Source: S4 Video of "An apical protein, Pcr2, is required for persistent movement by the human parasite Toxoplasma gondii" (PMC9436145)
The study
The authors study Pcr2, a protein of the apical complex (the cytoskeletal apparatus at the parasite's front end). They delete its gene and test what this does in the parasite's cycle of invasion, replication and egress (exit from the host cell).

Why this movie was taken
To compare parasites lacking Pcr2 with parasites lacking AKMT, another apical complex protein, a lysine methyltransferase linked earlier to motility. Intracellular parasites, grown in a cultured host cell monolayer (human fibroblasts or monkey BS-C-1 cells; which one is not stated for this movie), are treated with 5 µM A23187, a calcium ionophore used to induce egress. Three panels side by side: left and middle, pcr2 KO; right, akmt KO. The images look like transmitted-light DIC, with no fluorescent marker. The printed clock, apparently min:s, runs from 00:03 to 10:00. The caption gives a 1 s interval, but about 300 frames over this span means roughly 2 s per frame in the file. Scale bar 5 µm.

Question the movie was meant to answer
After the ionophore, what do the parasites and their host cell do in each knockout, and do the two knockouts differ?

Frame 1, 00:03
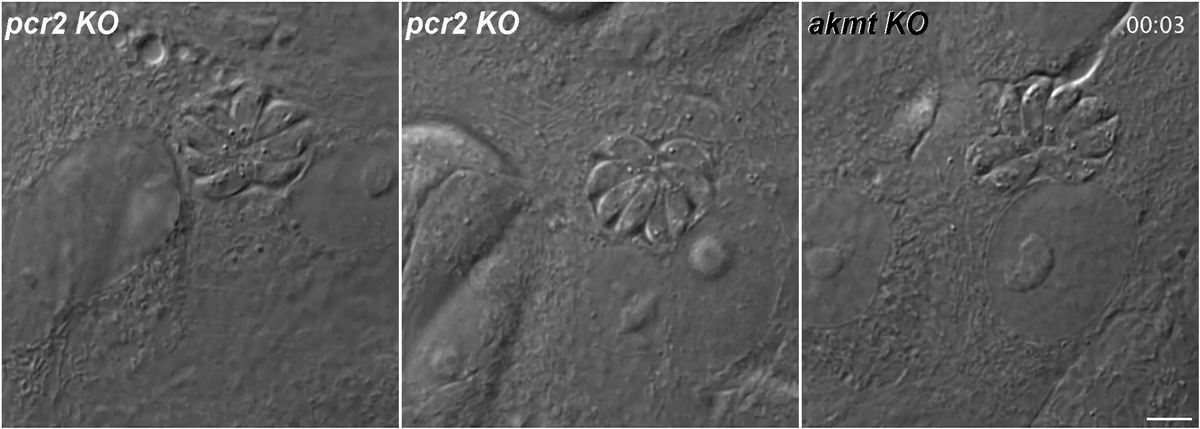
Each panel holds one vacuole of *Toxoplasma* tachyzoites inside a host cell, still in the resting, intracellular state. The parasites have divided in synchrony within a parasitophorous vacuole and stayed together as a rosette, with roughly eight or more plump, tapered cells visible radiating from a common centre. In other work, sister parasites in such rosettes are joined at their basal ends through a residual body, with the apical ends facing outward. The vacuoles sit against host nuclei, whose smooth outlines and nucleoli are clear in DIC, and the surrounding cytoplasm is granular and spread, so the host cells look intact.

In normal parasites, A23187 raises cytosolic calcium, which triggers conoid extrusion and microneme secretion. Secreted perforin helps permeabilise the vacuole and host membranes, while secreted adhesins coupled to actomyosin drive the gliding that carries parasites out. Egress therefore combines signalling, secretion, lysis and movement, and a mutant could fail at any of these. Known work links AKMT loss to poor motility; this comparison asks whether losing Pcr2 blocks the same step.

At 00:03 neither knockout shows a visible response: rosettes are compact and no parasite has left. Both mutants can evidently replicate and form ordered vacuoles, so any later defect probably lies in egress itself.

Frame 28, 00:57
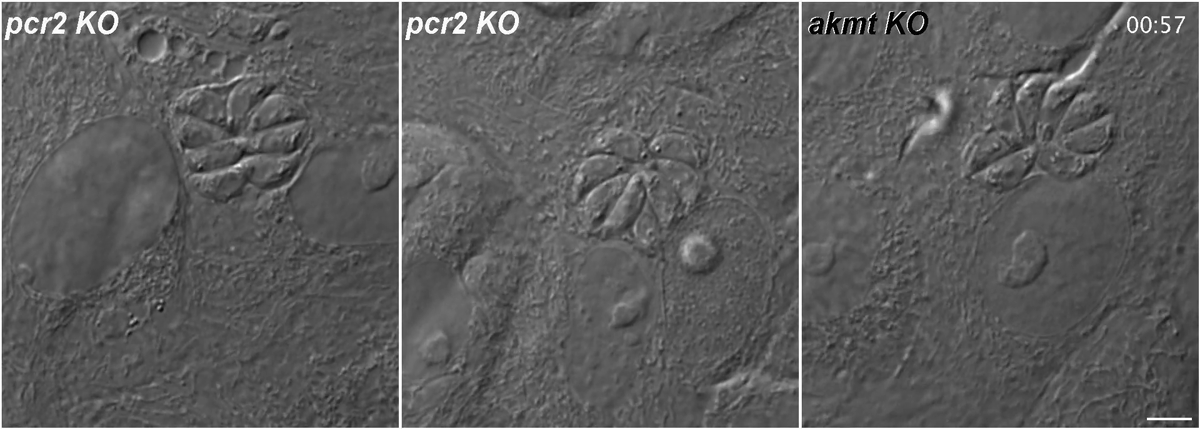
Nearly a minute into the recording, neither knockout has left its host cell, but the host of the middle *pcr2* KO vacuole is already changing. The nucleus touching that vacuole, smooth until about 00:45, turns finely speckled between about 00:49 and 00:57, while the nucleus beside it stays smooth in the same focal plane. This selective change probably marks early permeabilisation of the infected cell, since focus would affect both nuclei. The hosts of the other two vacuoles still look intact, with smooth nuclei and evenly granular cytoplasm.

All three rosettes hold together, with parasites anchored around a common centre. In both *pcr2* KO vacuoles the outlines and spacing of the parasites change slightly, but focus also shifts, so this is not evidence of active movement. The *akmt* KO rosette keeps its layout.

Beside the *akmt* KO vacuole, a diffuse patch sharpens into a curved ridge above a thin surface fold. This is probably host membrane ruffling, perhaps because A23187 also raises host calcium, although an out-of-focus parasite lying on the cell could look similar.

The absence of exit does not yet separate the mutants, but in at least one *pcr2* KO vacuole the ionophore seems to have started secretion before any visible movement.

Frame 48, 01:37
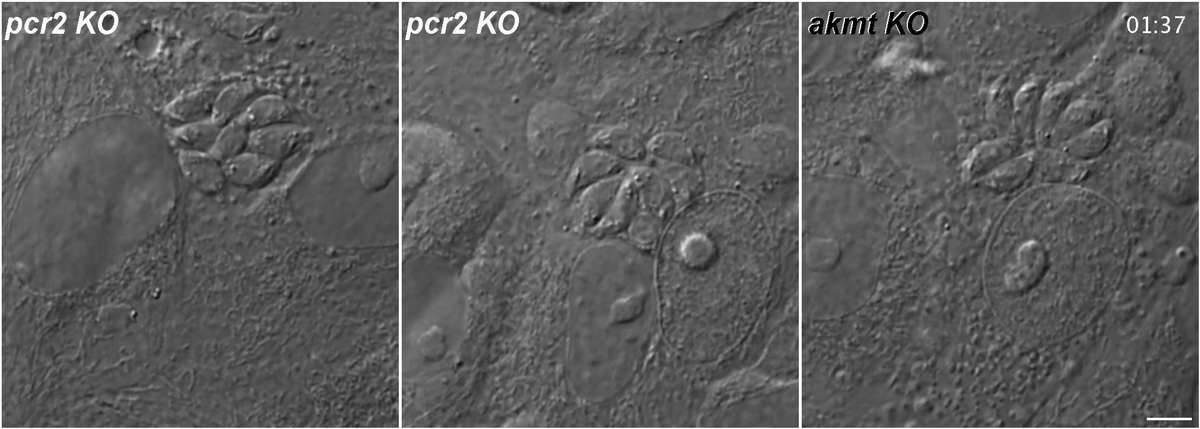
The infected hosts are now being permeabilised one after another, and a *pcr2* KO parasite makes the first clear movement. In the left vacuole, between about 01:01 and 01:09, one tachyzoite swings from lying side by side with its sisters to a diagonal posture across the centre of the rosette, and its neighbours on that side shift with it. The diagonal then holds. Several cells moving within eight seconds while the opposite row stays put fits a brief actomyosin-driven twist that stalls. It comes before visible damage there: the sharp line bounding the vacuole beads and breaks only from about 01:30, as ring-like vesicles appear around it.

The middle *pcr2* KO host, whose nucleus was speckled by 00:57, becomes coarser and blebs from about 01:29. The *akmt* KO host follows: its nucleus turns granular from about 01:08, rounded blebs swell beside the vacuole from about 01:23, and by 01:37 the nuclear rim is sharp and the cytoplasm coarse. The ridge near it breaks into bright, unfocused pieces that shift away from the vacuole.

Neighbouring nuclei stay smooth, which favours damage to the infected cells, probably by secreted perforin, over general ionophore toxicity. In other work, *akmt* KO parasites still secrete micronemes and permeabilise the host after A23187, yet hardly disperse [PMC3164638].

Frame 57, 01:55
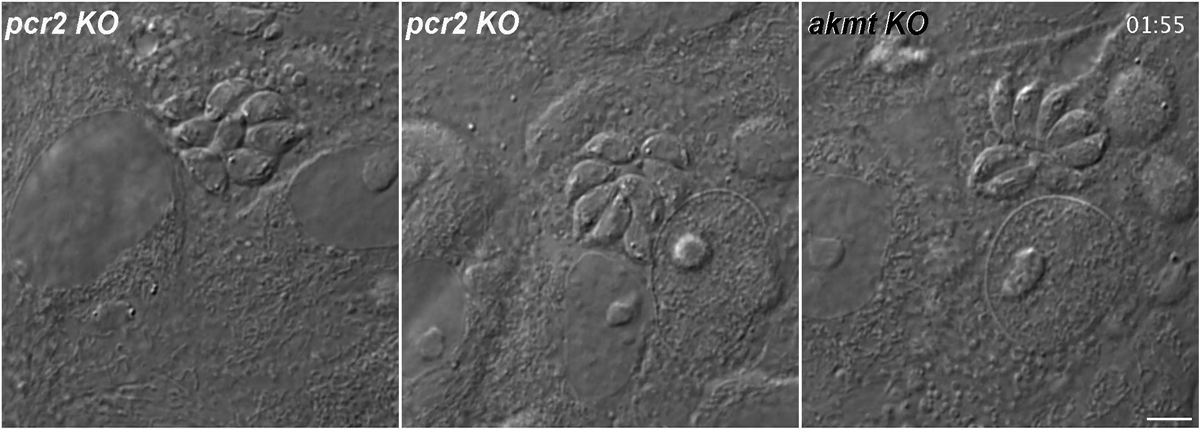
The host cell around the *akmt* KO vacuole keeps deteriorating, while its parasites still make no directed movement. Its nucleus rounds and shrinks, the nucleolus compacts, and the cytoplasm fills with small ring-like vesicles, probably swollen or fragmented organelles following ion and water entry. The large blebs beside the vacuole persist. The tachyzoites stand out more crisply with wider gaps between them, yet their narrow ends still converge on one centre, fitting parasites tethered at a residual body. In other work a more refractile look marks parasites whose host has been permeabilised [PMC3164638], so this sharpening need not involve motility.

In the middle *pcr2* KO panel, the bleb above the vacuole broadens and flattens and the granular nucleus persists; its parasites shift slightly but remain grouped. The left *pcr2* KO host now shows the same kind of damage: vesicles replace thread-like organelles around the vacuole, the line that bounded it has gone, and its parasites are separately outlined. The smooth nuclei on either side lie across what look like cell borders, so they probably belong to neighbours. The parasites keep the diagonal arrangement reached by 01:09.

Host damage in all three panels without exit points to a block at movement in both mutants, though a delay remains possible.

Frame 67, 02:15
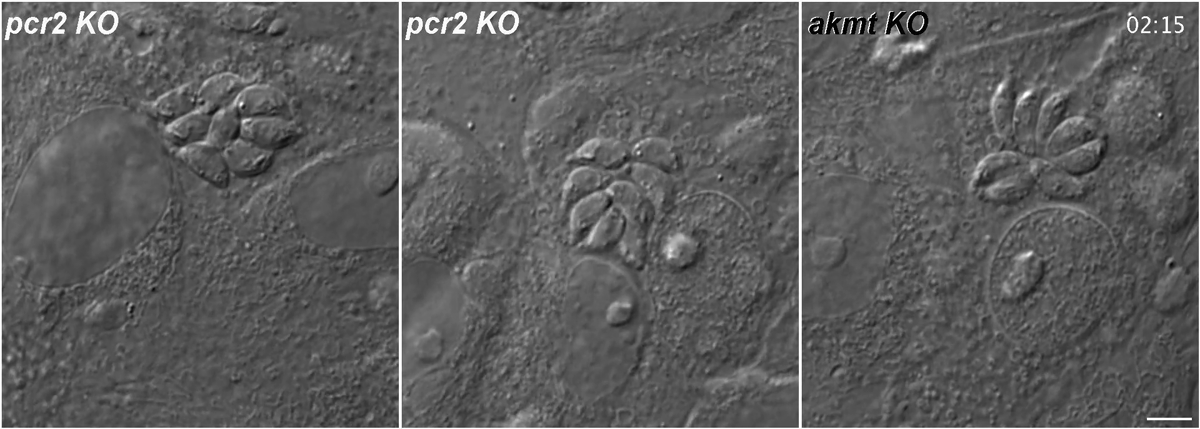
Damage spreads through the host cytoplasm, but parasites of neither genotype move out. In the middle *pcr2* KO panel, small ring-like vesicles become clearer above the vacuole, especially from about 02:06, resembling those already seen in the *akmt* KO host and probably representing swollen or fragmented organelles. The granular nucleus and the rosette both shift by roughly a micrometre or less, while the adjacent smooth nucleus stays in place. This supports the granular nucleus belonging to the infected cell and suggests its contents are retracting or settling passively, rather than parasites gliding. The nuclear rim fades at 02:15, but a change in height or focus could explain that.

The *akmt* KO tachyzoites keep their radial arrangement beside the granular nucleus, with no sustained movement. In the left *pcr2* KO panel, the parasites shift slightly as a group, ring-like vesicles surround them, and a rounded body with granules inside begins to appear beside the vacuole, probably a bleb of the damaged host. So far both mutants fit a failure of motility after the host is damaged; the *pcr2* KO parasites have managed only the one brief twist near 01:05.

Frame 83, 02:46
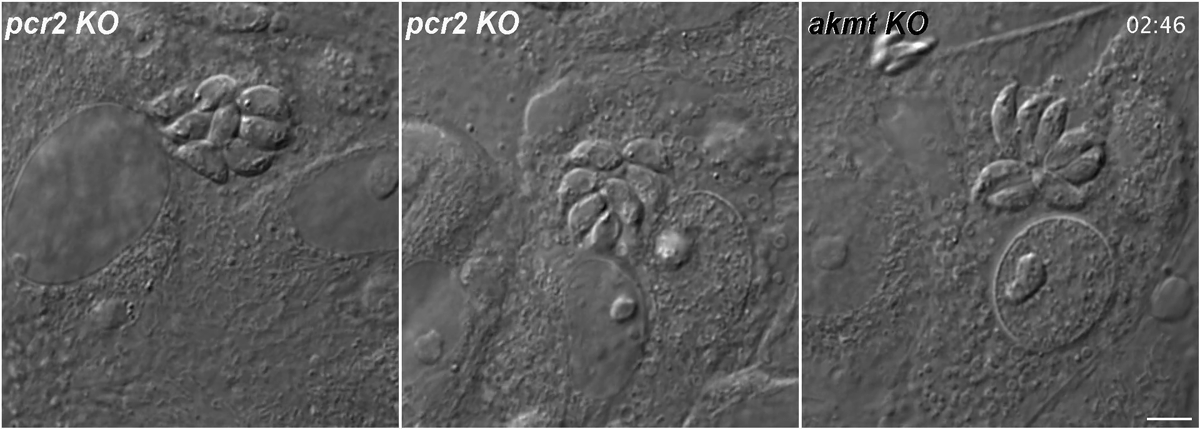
The *akmt* KO tachyzoites remain tethered to one another beside a damaged host nucleus, with no gliding or dispersal. A small rounded knot is now clear where their narrow ends converge, probably the residual body joining their basal ends, so the connections between sisters seem to have survived host lysis. Groups of *akmt* KO parasites are known to stay attached as rosettes after host breakdown [PMC3164638]. The parasites and nuclear rim sharpen abruptly between about 02:24 and 02:30, which is refocusing, but the nucleus is also shrinking gradually, to about 13.5 µm across by 02:46 from some 17 µm at the start. The large bleb beside the vacuole loses its smooth rounded outline, perhaps because it is deflating.

The same refocusing resolves the bright patch beyond this host as two crescent-shaped tachyzoites lying together, apparently outside the host cell. The patch has been in that place since about 01:37, so at least its later part was parasites rather than ruffled membrane.

In the middle *pcr2* KO panel, the granular nucleus and rosette drift slightly together again, fitting passive settling rather than motility. The left *pcr2* KO rosette stays compact. With no parasite leaving in either mutant, failure of sustained motility still fits best.

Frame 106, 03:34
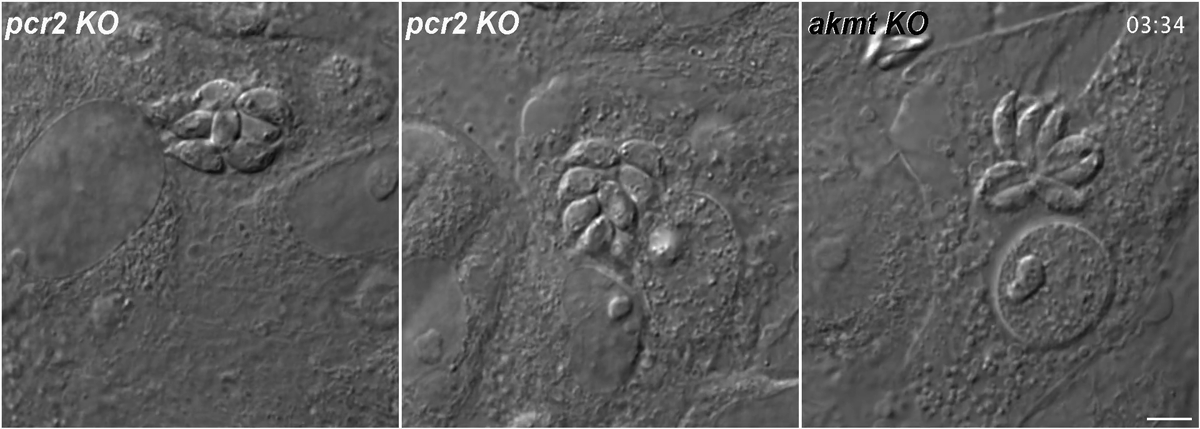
The *pcr2* KO parasites move again in abrupt, unsustained shifts, now in both vacuoles. In the left vacuole, between about 02:46 and 02:52, the two tachyzoites at the rosette's outer end swing together: one turns from lying flat to a steep tilt and the other slants beneath it, while the sisters opposite stay put. They then drift partly back by 03:34. In the middle vacuole, one tachyzoite on the inner side of the rosette changes from a slanted, partly overlapped profile to a plump, separate oval between about 02:54 and 03:11, then holds that position while its neighbours mostly keep their places. Focus jumps near 03:03, but the new arrangement outlasts it. These local changes fit a short twist or push that stalls.

The *akmt* KO parasites keep their tethered fan beside the damaged nucleus; their softer outlines at 03:34 coincide with a focal change and are weak evidence of movement.

A single shared motility block is therefore too simple: *pcr2* KO parasites seem able to start actomyosin-driven movement without sustaining it, as the twist near 01:05 already hinted, while *akmt* KO parasites have shown no clear start. No rosette parasite has left in any panel.

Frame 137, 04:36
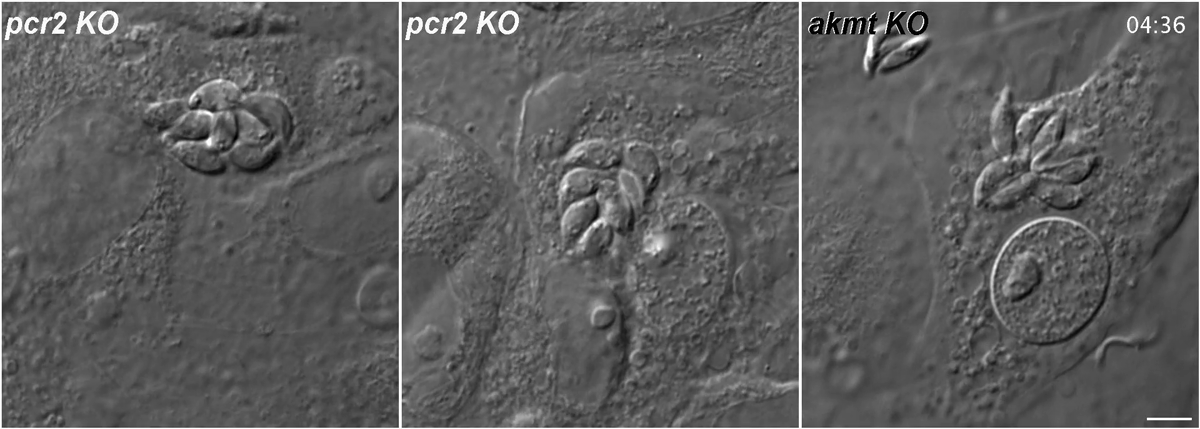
The *pcr2* KO parasites are moving in abrupt bursts that stall, which strengthens the view that they can start movement but not sustain it. In the middle vacuole, between about 03:46 and 04:04, the tachyzoites nearest the damaged nucleus rearrange. The outer one swings from lying across the rosette to a steep, curved posture, and a narrow profile replaces the plump oval beneath it. They then mostly hold this arrangement to 04:36, while neighbours on the far side barely shift. A local jump beside still sisters fits a brief actomyosin-driven twist or push better than passive settling. In the left *pcr2* KO rosette the outer parasite is bending into a crescent along the margin at 04:36, although focus also drifts there.

The *akmt* KO parasites keep their tethered fan; the straighter outer parasite at 04:36 coincides with refocusing. Their host is what moves: its margin beside the rosette draws inward by a micrometre or two over this minute, exposing clear space, and its nucleus stays small with a compact nucleolus. This looks like slow shrinkage of a lysed cell. Neither rosette type has dispersed.

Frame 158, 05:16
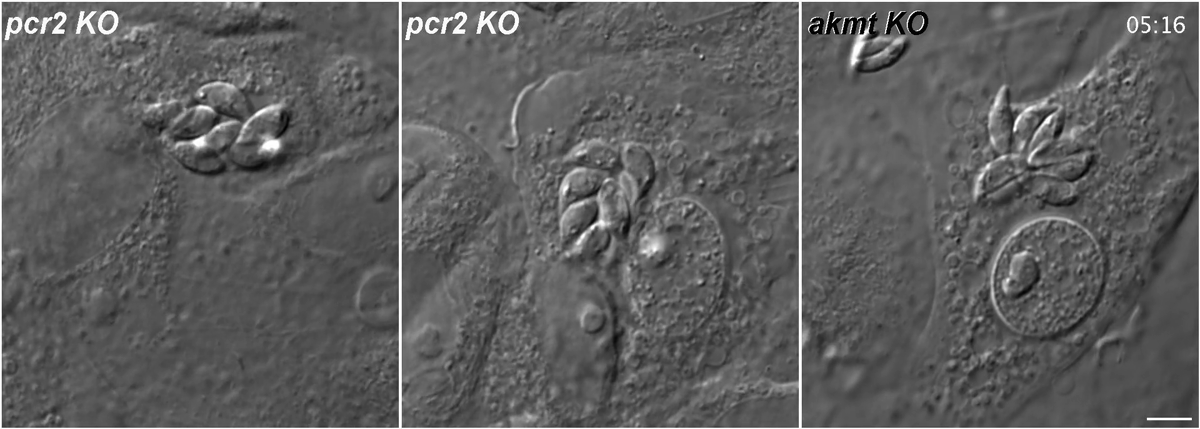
The left *pcr2* KO vacuole now gives the clearest sign yet of parasite motility, again as a burst that stalls. At 04:42 a tachyzoite bends sharply around the rosette's outer end. By 04:49 that curved profile has gone from the margin, and by 05:03 two plump parasites lie there, one angled outward. They hold roughly this arrangement to 05:16, while the sisters on the opposite side barely shift. A smaller central parasite then tilts from upright to slanted between 05:10 and 05:16. Focus wavers near 04:42, but the new layout outlasts it, so the movement is real.

The host here is already damaged, but slow collapse would carry sisters along together. A single cell bending and turning within seconds beside still neighbours more likely shows actomyosin-driven force that starts and cannot be sustained.

The middle *pcr2* KO rosette shifts little, and the *akmt* KO parasites keep their fan. No parasite has left these rosettes, but the contrast in motility appears in both *pcr2* KO vacuoles.

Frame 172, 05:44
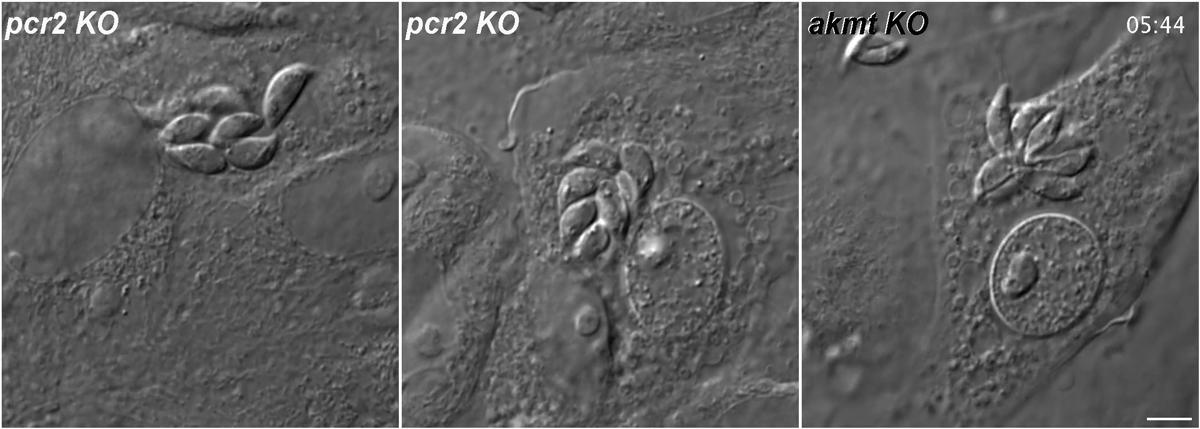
A *pcr2* KO tachyzoite in the left vacuole now drives itself partly out of its rosette, the largest movement so far and the first clearly outward one. After little change to 05:31, the outer parasite swings up and out between about 05:32 and 05:36: within some four seconds its outer tip shifts by about 6 µm, most of a body length, and it points away from its sisters. It then stops, and to 05:44 its inner end still lies against the group. Focus shifts just afterwards, but cannot account for so large a displacement of one parasite past its sisters. The cell uncovered beneath it turns in the same few seconds.

This fits a burst of actomyosin-driven gliding that cuts out, perhaps with a basal tether adding resistance. The line bounding the vacuole broke up long before, so the parasite is probably lying in the cytoplasm of a damaged host; whether any of it has crossed the host surface is not shown.

The middle *pcr2* KO rosette barely changes, and the *akmt* KO parasites keep their fan, so the contrast strengthens: *pcr2* KO parasites can generate real thrust but have not sustained it.

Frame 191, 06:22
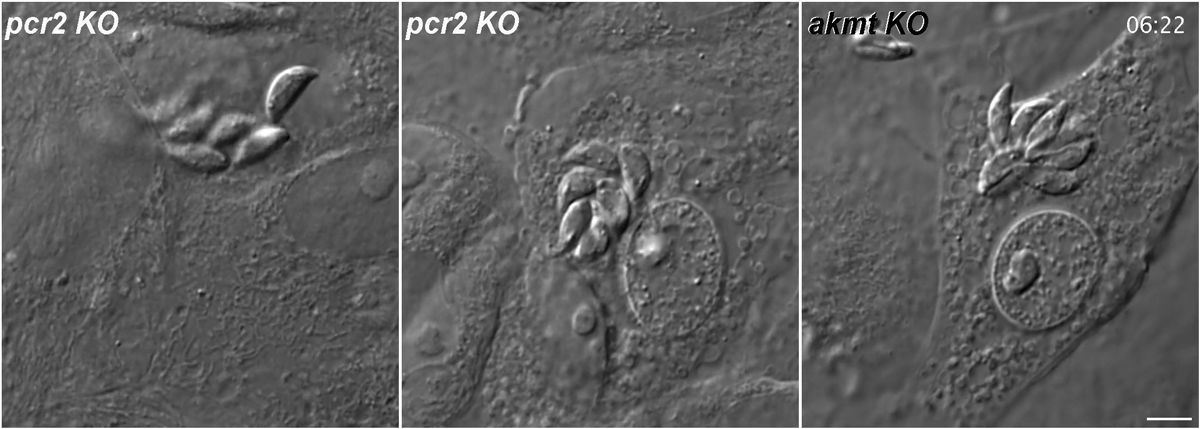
The *pcr2* KO parasite that pushed out of the left rosette has stalled: from 05:44 to 06:22 it stays angled outward, its outer tip bent and its inner end against the group, so that burst has not been followed by continued gliding. Its nearest sister now starts to move more slowly, tilting outward between about 06:02 and 06:22 and seeming to roll by the end. Focus shifts near 05:57, but this turn continues after it has steadied. The separate timing suggests each parasite activates its own motor intermittently, though a pull through a shared basal tether is possible.

The middle *pcr2* KO rosette makes another brief move: by 06:11 the parasites at its lower end have swung into a steeper, side-by-side arrangement, and they largely hold it to 06:22.

The *akmt* KO fan remains static, although the shrinking host has drawn back so far that the outer parasite's tip now projects past the retreating margin; the host moved, not the parasite. One of the two separate parasites beyond this host, partly hidden by the label, changes tilt, but passive rocking could explain that. The contrast holds: thrust starts repeatedly in *pcr2* KO but still produces no escape.

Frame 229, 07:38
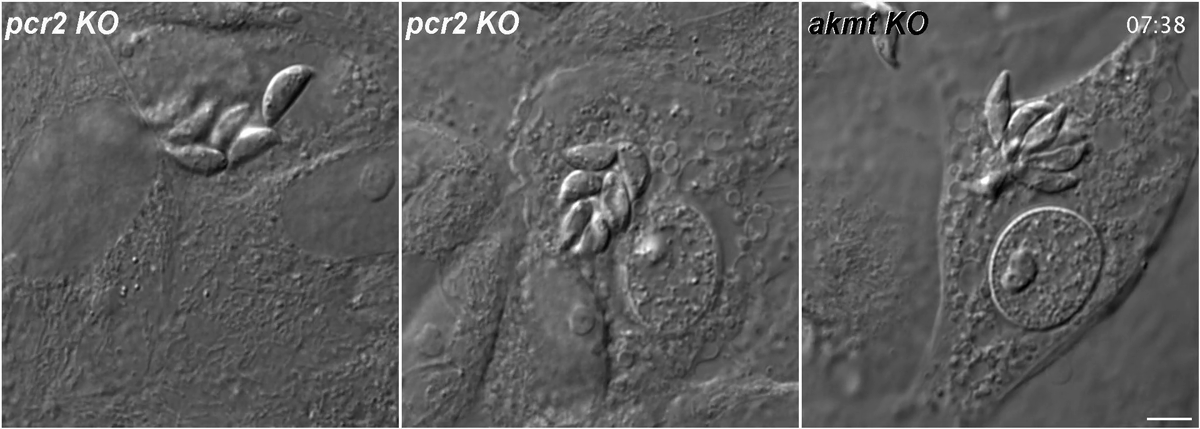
The *pcr2* KO parasites keep firing brief, separate movements that rearrange the rosettes without carrying anyone away. In the middle vacuole, the tachyzoite at the end farthest from the host nucleus swings between about 06:34 and 06:44 to lie straight across the rosette, then holds there to 07:38. At the opposite end, the outermost parasite stretches a thin tip over the neighbouring cell near 07:00 but has drawn it back by about 07:16, an outward push that reverses. In the left vacuole, the parasite that pushed out stays stalled, while a more central sister turns steeper and narrower between about 06:49 and 07:00, then stops. Such jumps fit actomyosin thrust that starts and cuts out, though crowding or a shared tether could pass one parasite's push to another.

The *akmt* KO fan keeps its layout; the outermost pair beside the residual body slowly tips on end from about 06:40. One of the separate parasites beyond that host bends and pivots from nearly flat to steep by 07:38. That is more than passive rocking, so residual motility is possible, but a loosely attached cell could be turned by fluid. No rosette has dispersed.

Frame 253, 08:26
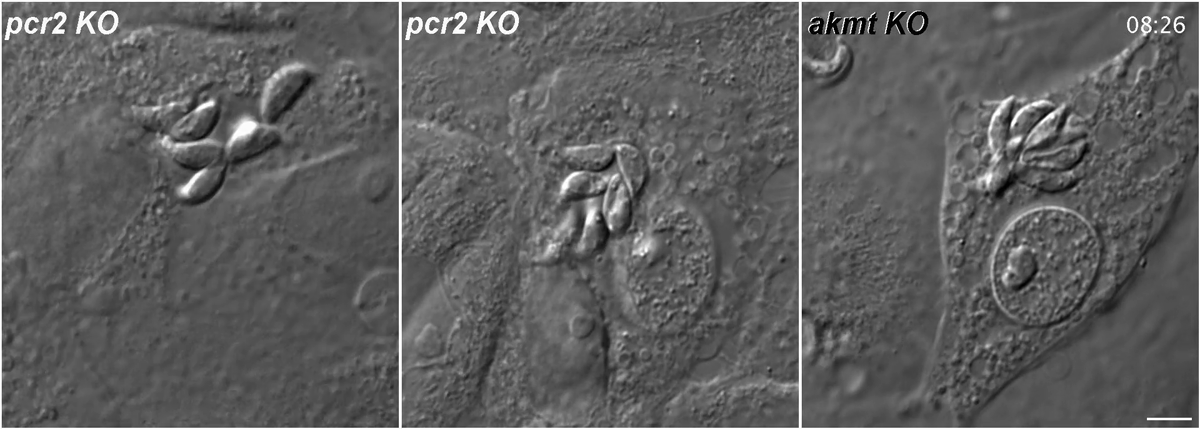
The *pcr2* KO parasites now produce their second clear outward push from the left vacuole, and again it comes from one cell while most sisters stay put. The central tachyzoite turns upright by 07:56 and pauses; by 08:19 its central profile has faded and a tip shows beneath the lower sister. By 08:26 a whole parasite projects on that side, its narrow inner end still at the sisters' junction. It is probably the same cell, having slid under or between them. Focus rises during this step, but cannot create the new outward position.

The middle vacuole rearranges twice. Between about 07:38 and 07:42 two or three of its inner tachyzoites flip together from steep to crosswise. The parasite beside the damaged nucleus then turns steep and narrows to a slender profile by about 08:15, and the outermost lower one juts out by about 08:19. Thrust is evidently still available several minutes after lysis, fitting intermittent motor activity; none has left its group.

The *akmt* KO fan persists, its outer parasite only curving inward as the host margin closes around it. One separate cell beyond that host shifts about a body length by 08:11 and curls up, then stays there: drift or residual motility.

